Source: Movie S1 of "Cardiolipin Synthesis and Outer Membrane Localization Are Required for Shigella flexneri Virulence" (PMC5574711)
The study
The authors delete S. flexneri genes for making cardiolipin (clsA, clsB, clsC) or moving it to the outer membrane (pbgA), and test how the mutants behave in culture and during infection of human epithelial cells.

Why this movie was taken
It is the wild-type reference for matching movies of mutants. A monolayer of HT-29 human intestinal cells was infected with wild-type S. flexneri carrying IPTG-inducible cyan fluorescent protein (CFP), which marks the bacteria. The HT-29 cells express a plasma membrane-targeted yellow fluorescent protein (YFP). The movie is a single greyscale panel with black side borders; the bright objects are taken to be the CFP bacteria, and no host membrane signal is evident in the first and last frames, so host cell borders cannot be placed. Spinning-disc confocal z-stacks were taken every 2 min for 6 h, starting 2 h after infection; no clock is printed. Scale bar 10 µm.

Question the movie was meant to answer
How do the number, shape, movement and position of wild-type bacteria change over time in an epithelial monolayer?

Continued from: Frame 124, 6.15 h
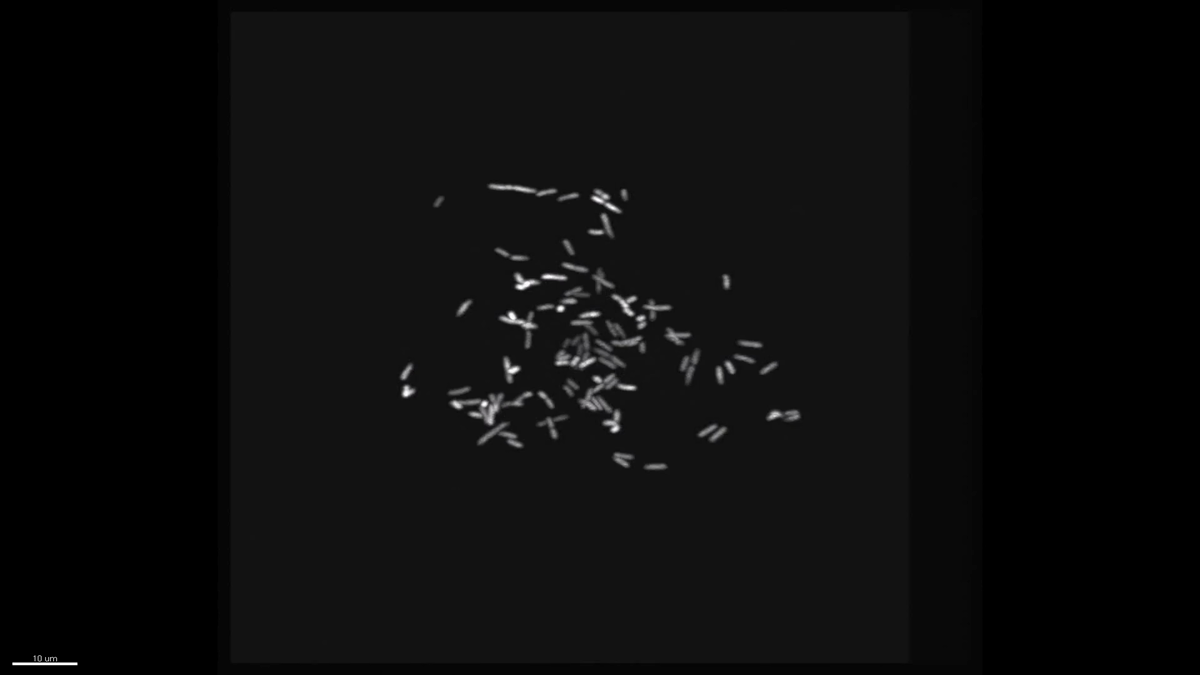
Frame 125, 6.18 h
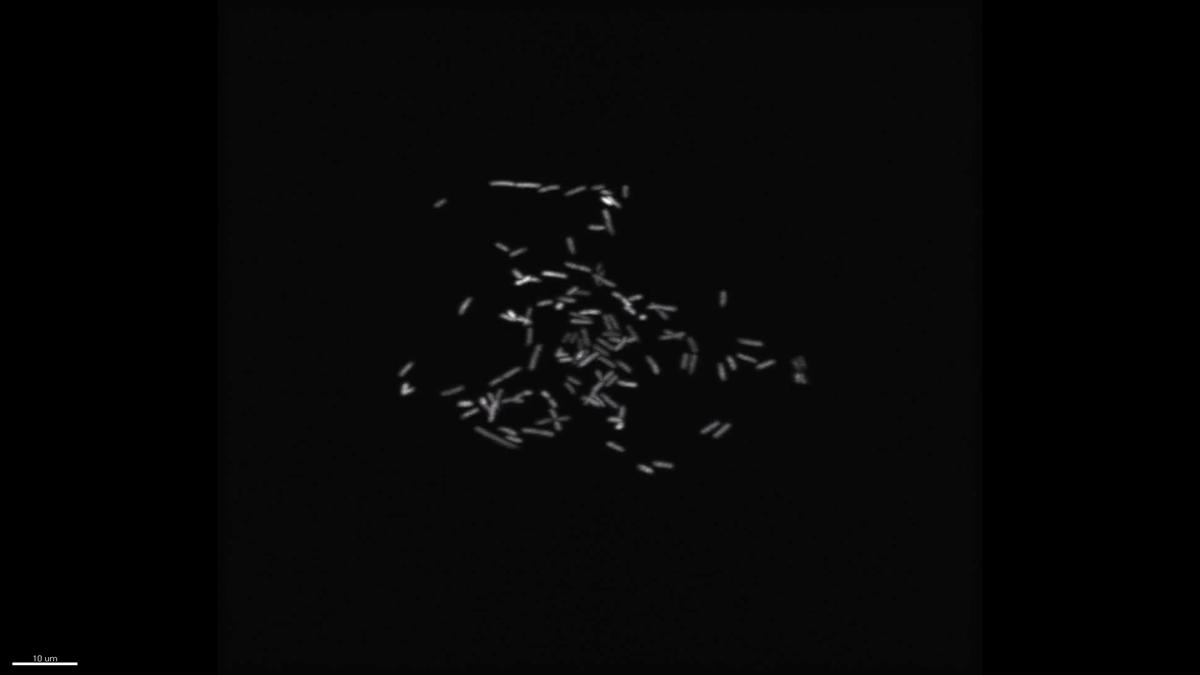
The wild-type *Shigella* barely grow in number over these 2 min, but local groups break apart. At the upper group, the 7 µm rod now shows a clear gap between two rods of about 3.5 µm, confirming joined daughters. They remain end to end, so division has again not started dispersal.

Elsewhere, a compact cluster above the lower-left group opens into two well-separated rods, while the V-shaped pair at the lower rim splits, leaving its likely members about 5 µm apart. Actin motility is the probable driver, since the nearby parallel pair hardly moves.

The outermost bacteria apparently shift together by about 7 µm and look smeared and speckled, as if moving during the z-stack. Such shared displacement favours movement of the host cell or compartment carrying them, making independent actin-driven turning, my first suggestion at 6.15 h, less likely here. The overall dimming includes the background, so it does not indicate CFP loss.

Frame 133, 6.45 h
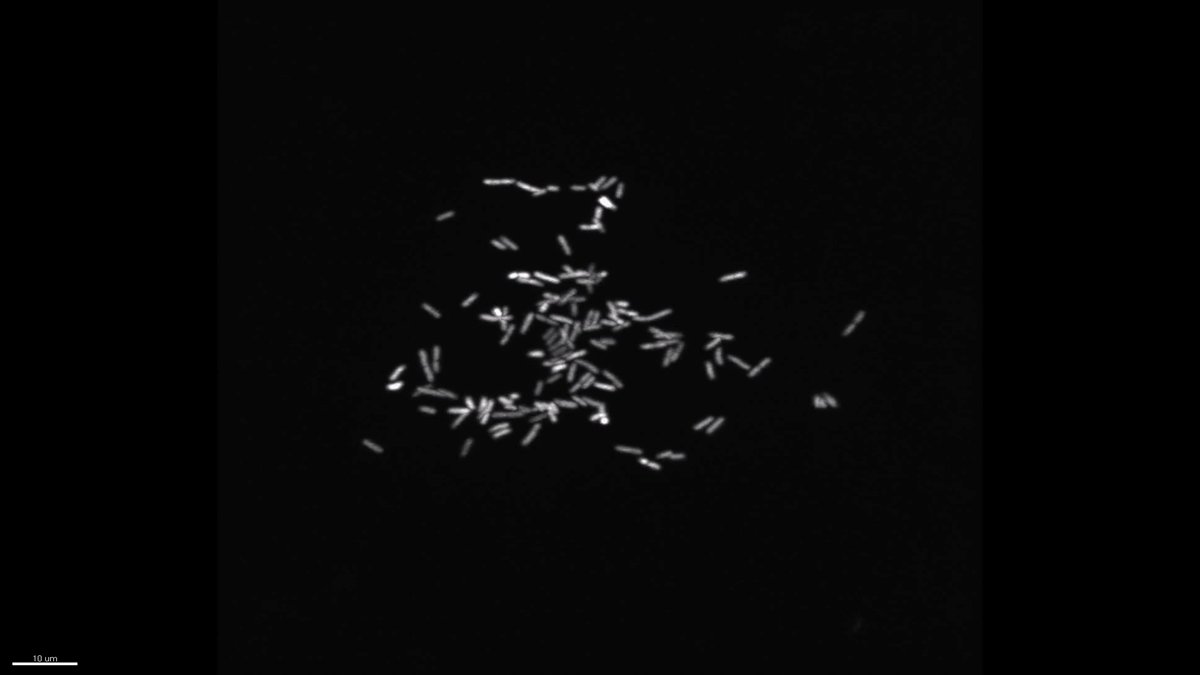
The wild-type *Shigella* are spreading outward again, widening the occupied patch from about 62 to 77 µm in 16 min, with roughly 145 bacteria visible. This reverses the earlier contraction. Rods from the lower-left group streamed toward the left outpost, some briefly strung in lines, then fanned out around it. One now lies about 9 µm from that outpost, farther from the patch. Actin-based motility probably drives this advance, though entry into new host cells cannot be seen.

On the opposite flank, a rod left the edge of the main patch, apparently covering about 7 µm outward by 6.21 h. It went on, lengthened to nearly 5 µm with a mid-cell gap, and now sits about 13 µm from the outermost bacteria. Those, about four short rods in two pairs, drew into one compact cluster and moved back and forth together, which supports my 6.18 h idea of a shared carrier or compartment.

Elsewhere little moves. Dim central rods lie side by side from about 6.31 h, and the parallel pair still hardly shifts. The upper chain's end rod is about 4.8 µm long with a mid-cell gap, so growth and division continue there without dispersal.

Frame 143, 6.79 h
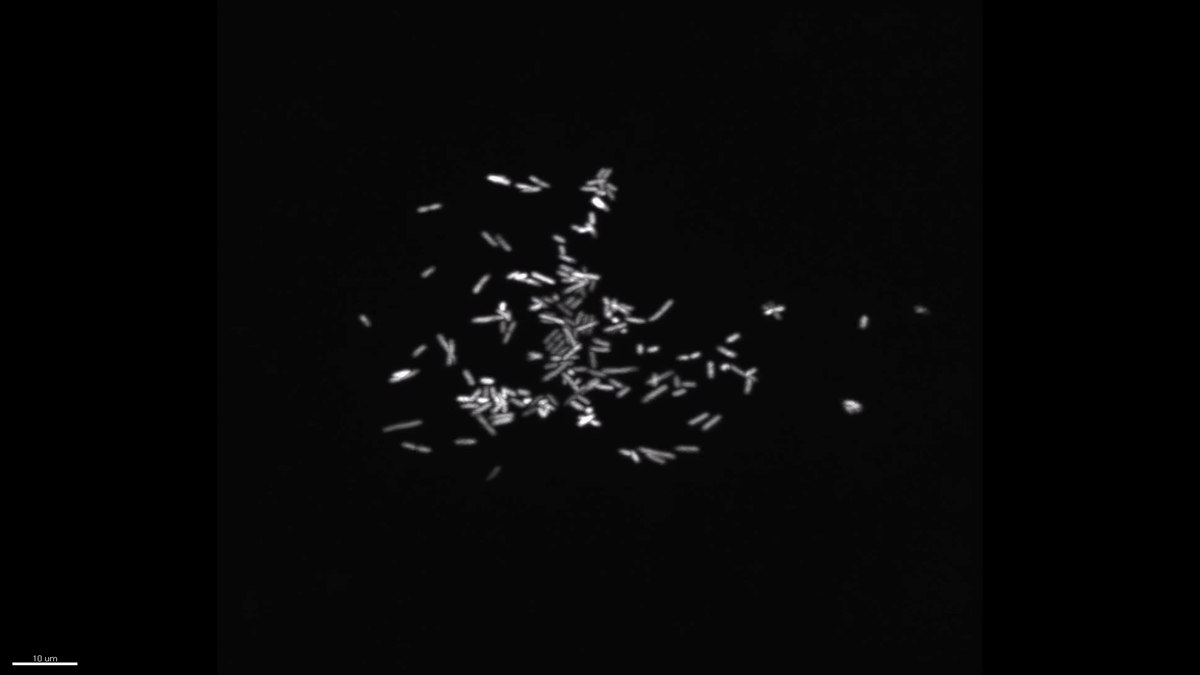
The wild-type *Shigella* still advance outward while multiplying, stretching the occupied patch from about 77 to 87 µm in 20 min, with roughly 155 bacteria visible. On the far side, the lone outermost rod split by 6.52 h, and its likely daughters stood about 7 µm apart 2 min later. One stayed out, while the other apparently ran back to the main patch within about 4 min, so siblings can part in opposite directions. A faint rod then appeared about 9 µm farther out after 6.72 h. Nearer the main patch, about four rods now form a tight knot. Several were loosely spaced there minutes earlier, so gathering explains the knot better than division, perhaps against a host-cell barrier.

The outermost compact cluster moved about 8 µm outward, then about halfway back, without dispersing, while the rod nearby mostly held position. That again fits a shared carrier, but one smaller than a drifting host cell.

In the upper chain, the end rod probably divided and folded its daughters side by side. The stacked central rods and the parallel pair scarcely move, so neither age nor crowding guarantees dispersal.

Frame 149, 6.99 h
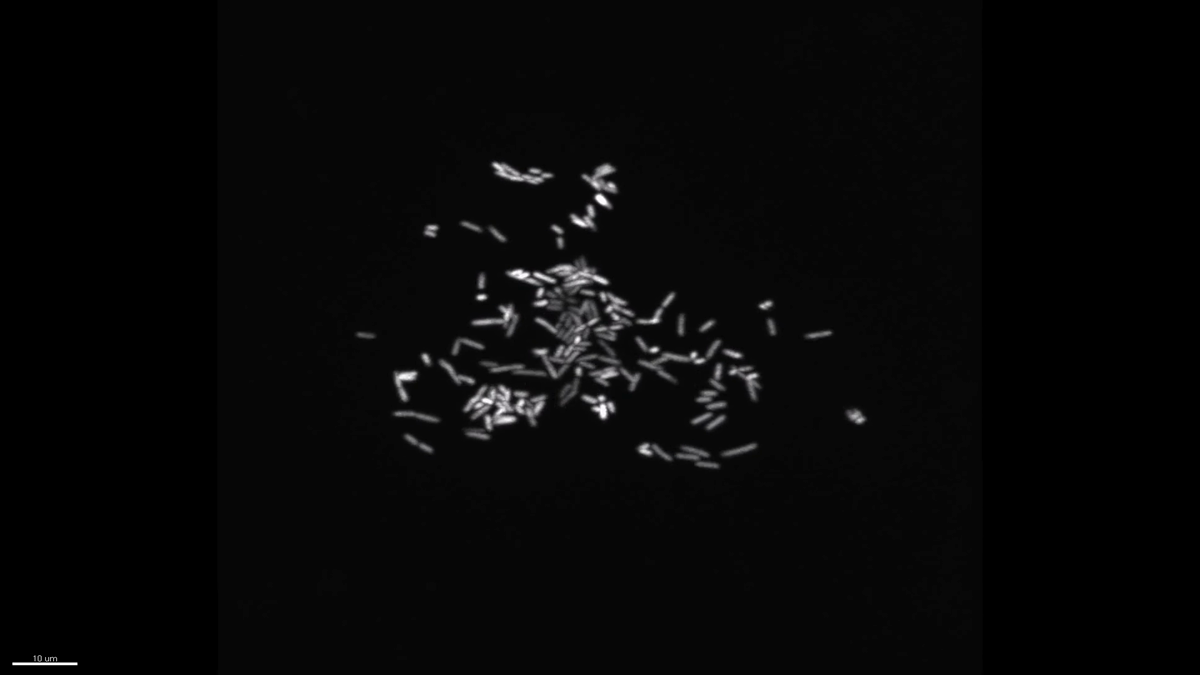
The wild-type *Shigella* keep dividing, but their outward advance falters, with the occupied patch narrowing from about 87 to 78 µm in 12 min and roughly 175 bacteria visible. The faint outermost rod was gone within 2 min. Another appeared briefly near the field edge at 6.85 to 6.89 h, so depth or field limits may hide scouts. The lone outer rod moved about 7 µm inward. On the opposite flank, one rod, if matched correctly, ran about 9 µm out and nearly back within 4 min. In HT-29 cells, failed membrane protrusions collapse and return bacteria to the first cell, but on average after about 46 min (PMC4236203), so a reversed or looping actin-driven path explains this quick return better.

The outer knot opened within 2 min, weakening my barrier explanation at 6.79 h. The outermost cluster again shifted outward and partly back while staying compact, fitting confinement.

At the upper left, an end-to-end pair folded side by side between 6.89 and 6.92 h. Several rods gathered beside the still parallel pair, while the lower-rim chain lengthened into an arc, perhaps along a host-cell edge.

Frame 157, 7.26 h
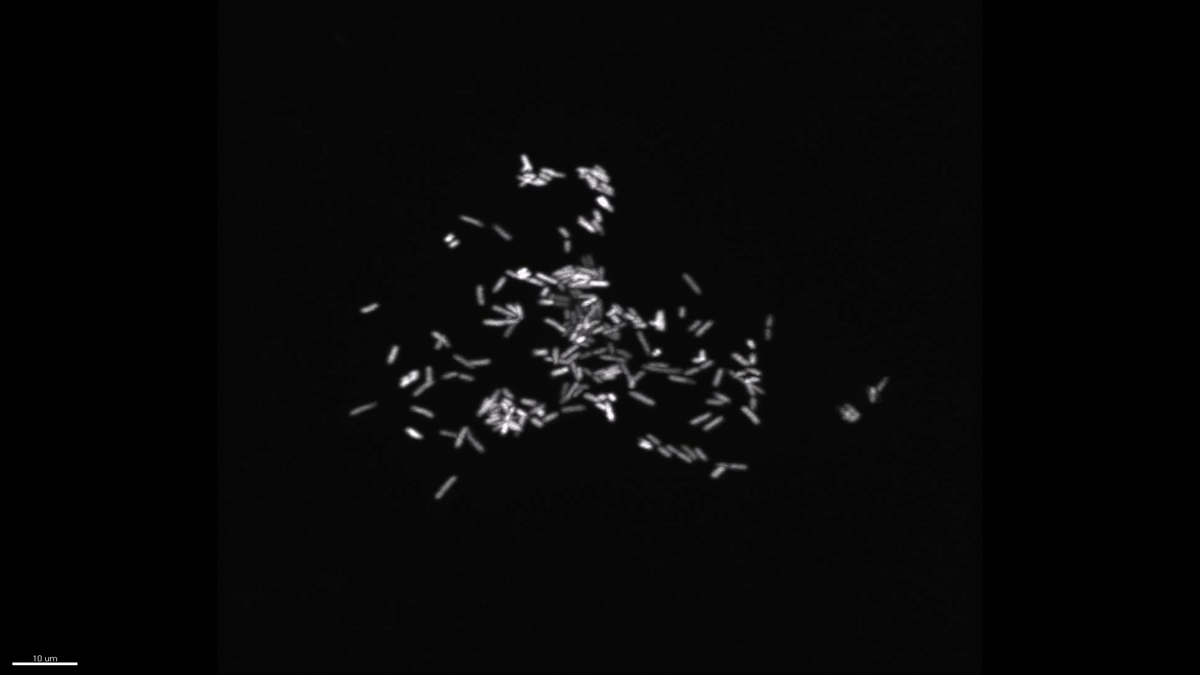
The wild-type *Shigella* advance again at several margins, widening the occupied patch from about 78 to 83 µm in 16 min, with roughly 180 bacteria visible. At the lower left, a faint rod appeared beyond the group by 7.12 h, others regrouped behind it, and a rod now lies about 7 µm past them. Actin-driven motility is the likely cause, perhaps through membrane protrusions.

On the far side, the lone outer rod continued inward and rejoined the main patch by 7.09 h. At 7.06 h two closely paired bacteria, probably the last members of the opened knot, appeared about 17 µm farther out. They went on outward as a loosely joined pair, then came back by 7.26 h and now lie beside the outermost cluster. Their joint run suggests that daughters can be carried together soon after dividing. The cluster stayed compact, so nearby motility does not free its members.

The lower-rim arc lost its end rod within 2 min and became a staggered row, weakening the host-edge explanation. The upper chain shortened as its end rod turned upright, while the parallel pair persists after several neighbours dispersed.

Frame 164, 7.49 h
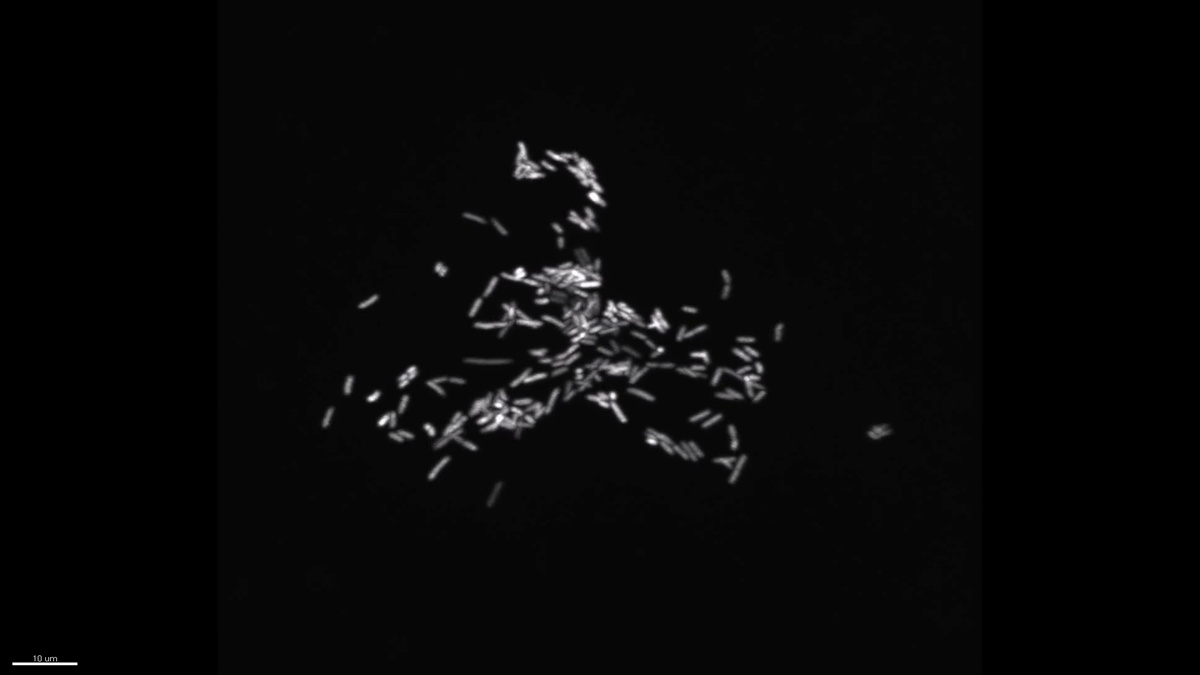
The wild-type *Shigella* keep sending scouts outward while most packed groups hold, stretching the occupied patch from about 83 to 87 µm in 14 min, with roughly 195 bacteria visible. On the far side, the pair beside the outermost cluster ran about 7 µm outward between 7.29 and 7.33 h, then was gone by 7.39 h, lost to depth or the field edge. The cluster crept about 5 µm outward, still compact, so its bacteria probably move as one confined unit.

At the lower left, rods pushed about 4 µm farther out. A faint rod emerged below the large cluster by 7.39 h and now lies nearly 10 µm beyond it, probably actin-driven and at another depth. The cluster itself loosened into a band linking it with scattered rods.

A dim rod about 7 µm long slid out of the crowded interior from about 7.39 h. It shows no mid-cell gap, unlike the joined daughters seen elsewhere, so it may be a bacterium whose division lags its growth, although a very fine septum could be hidden. The small upper-left pair tumbles and shifts without separating, and the parallel pair persists.

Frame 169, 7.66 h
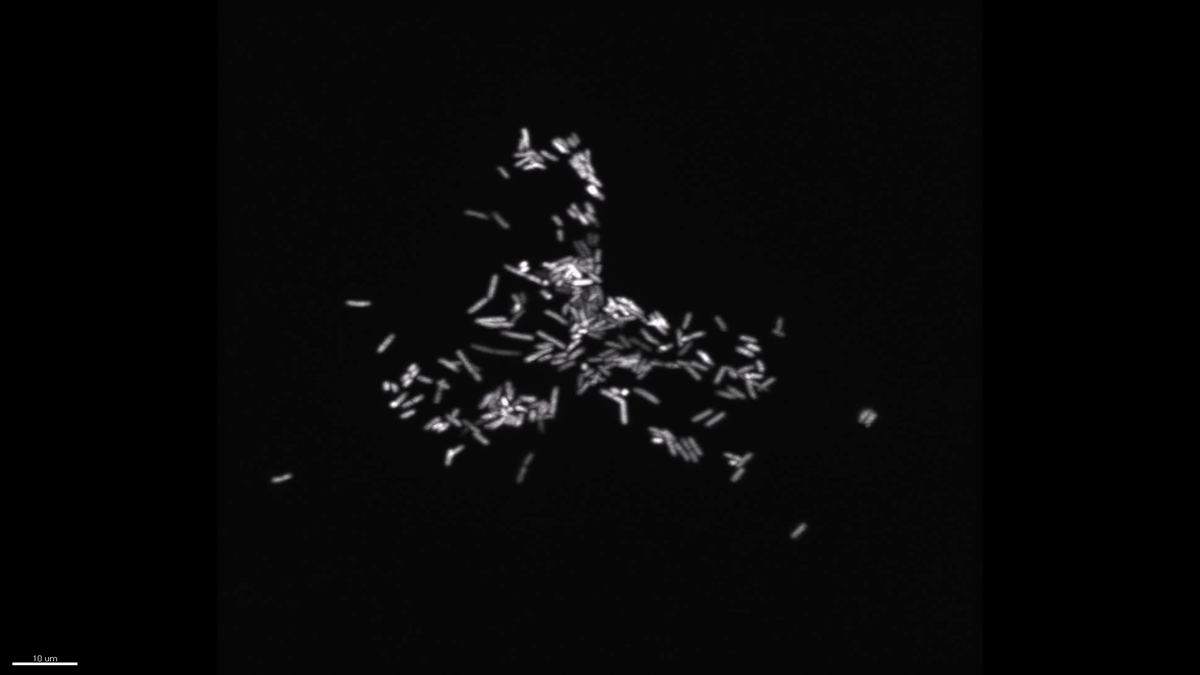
The wild-type *Shigella* send out two new scouts while the bulk of the patch stays put, stretching it from about 87 to 93 µm in 10 min, with roughly 210 bacteria visible. At the left margin, one rod ran roughly 12 µm outward within 4 min, then stalled and mostly turned in place. That fits a protrusion pushed into a neighbouring cell and then confinement, though an actin tail that stopped working would look the same.

At the lower right, division apparently preceded escape. A long rod resolved into two side by side by 7.60 h. One then seems to have left, appearing about 10 µm away 2 min later and 12 µm farther along by 7.66 h, while its likely sibling stayed.

Not all movement is outward. The faint rod below the large cluster drew back about 6 µm and now shows a mid-cell gap. The small upper-left pair shifted inward together, dimmed and vanished by 7.66 h, probably in depth. The outermost cluster moved about 3 µm inward, still compact.

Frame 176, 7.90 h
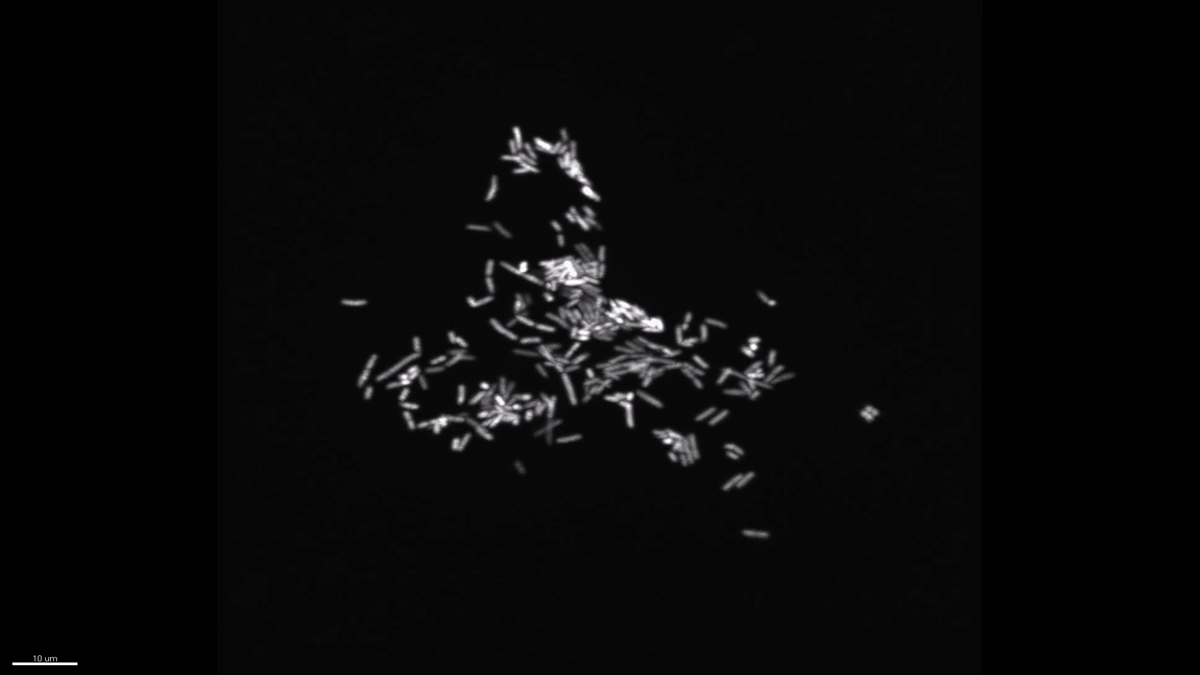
The wild-type *Shigella* pull in some of their scouts this time, narrowing the occupied patch from about 93 to 83 µm in 14 min, although division probably continues, with roughly 230 bacteria visible. The left scout turned toward the main group, moved about 6 µm inward by 7.73 h and had probably rejoined it by 7.80 h. That return weakens my 7.66 h suggestion of entry and confinement. A protrusion that failed and retracted, or a reversed actin-driven path, fits better. The lower-right scout also moved about 6 µm inward, and another rod swung out from that flank toward the outermost cluster by 7.86 h, then apparently rejoined the patch by 7.90 h.

The faint rod below the large cluster finished dividing, and its likely daughters now lie about 9 µm apart, so here separation quickly led to dispersal. In contrast, the parallel pair and the outermost cluster barely moved.

A blurred, pair-like object beyond the upper right margin appeared at 7.70 h, covered about 19 µm in 2 min, then about 11 µm in each of the next two intervals, and was gone by 7.83 h. Bacteria in the patch have apparently jumped nearly as fast, so actin motility could explain it; a pair drifting outside the cells is also possible.

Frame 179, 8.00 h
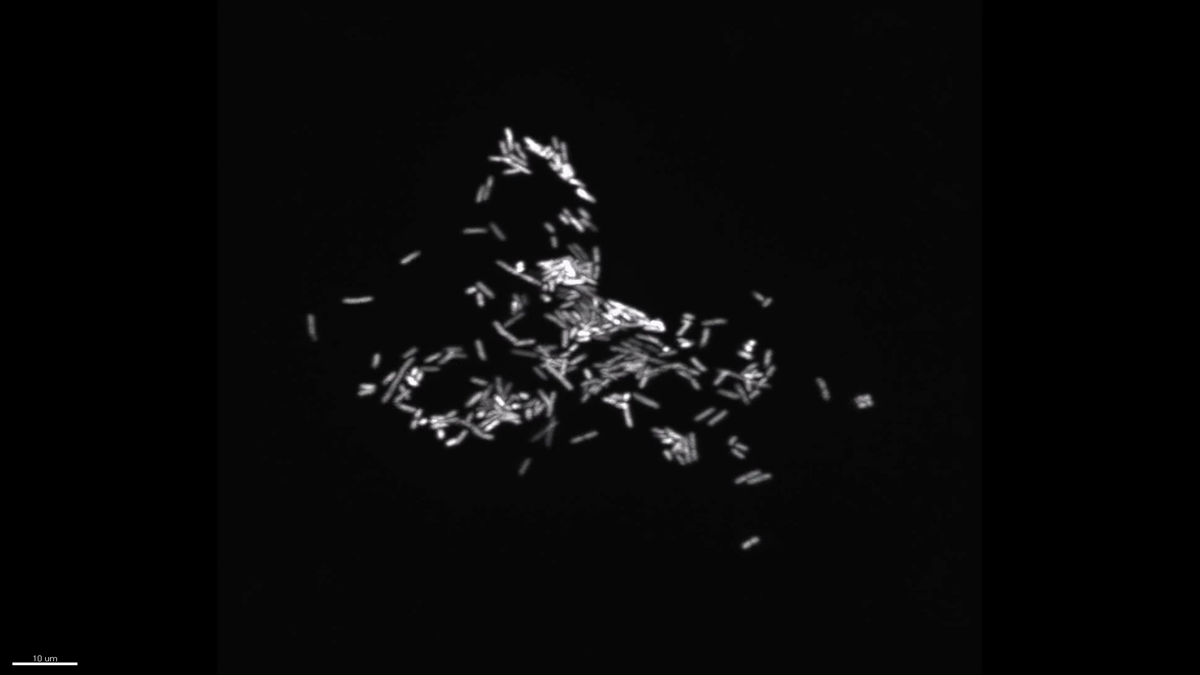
The wild-type *Shigella* release new scouts on both flanks, re-widening the occupied patch from about 83 to 87 µm in 6 min, with roughly 240 bacteria visible. An end-to-end pair left of centre stayed put until 7.93 h, then broke up within 2 min. One likely member ran roughly 12 µm outward over two intervals, leaving three rods regrouped behind it. A second rod appeared beyond the left margin only at 8.00 h, about 10 µm from a splayed group that seems to have lost a member. Sudden starts at 3 to 5 µm/min suggest actin tails switching on, or an obstacle giving way.

On the far side, a rod left the group's edge, covering about 6 µm toward the outermost cluster. That cluster smeared and shifted about 4 µm outward, then mostly returned. It is still a compact group of about four short rods, with no sign of growth since 6.15 h, so it is confined, arrested or both.

Near the upper left, one bent rod became a side-by-side pair by 7.93 h, probably daughters folding together. The lower-right scout mainly turned in place, and the parallel pair hardly moved.

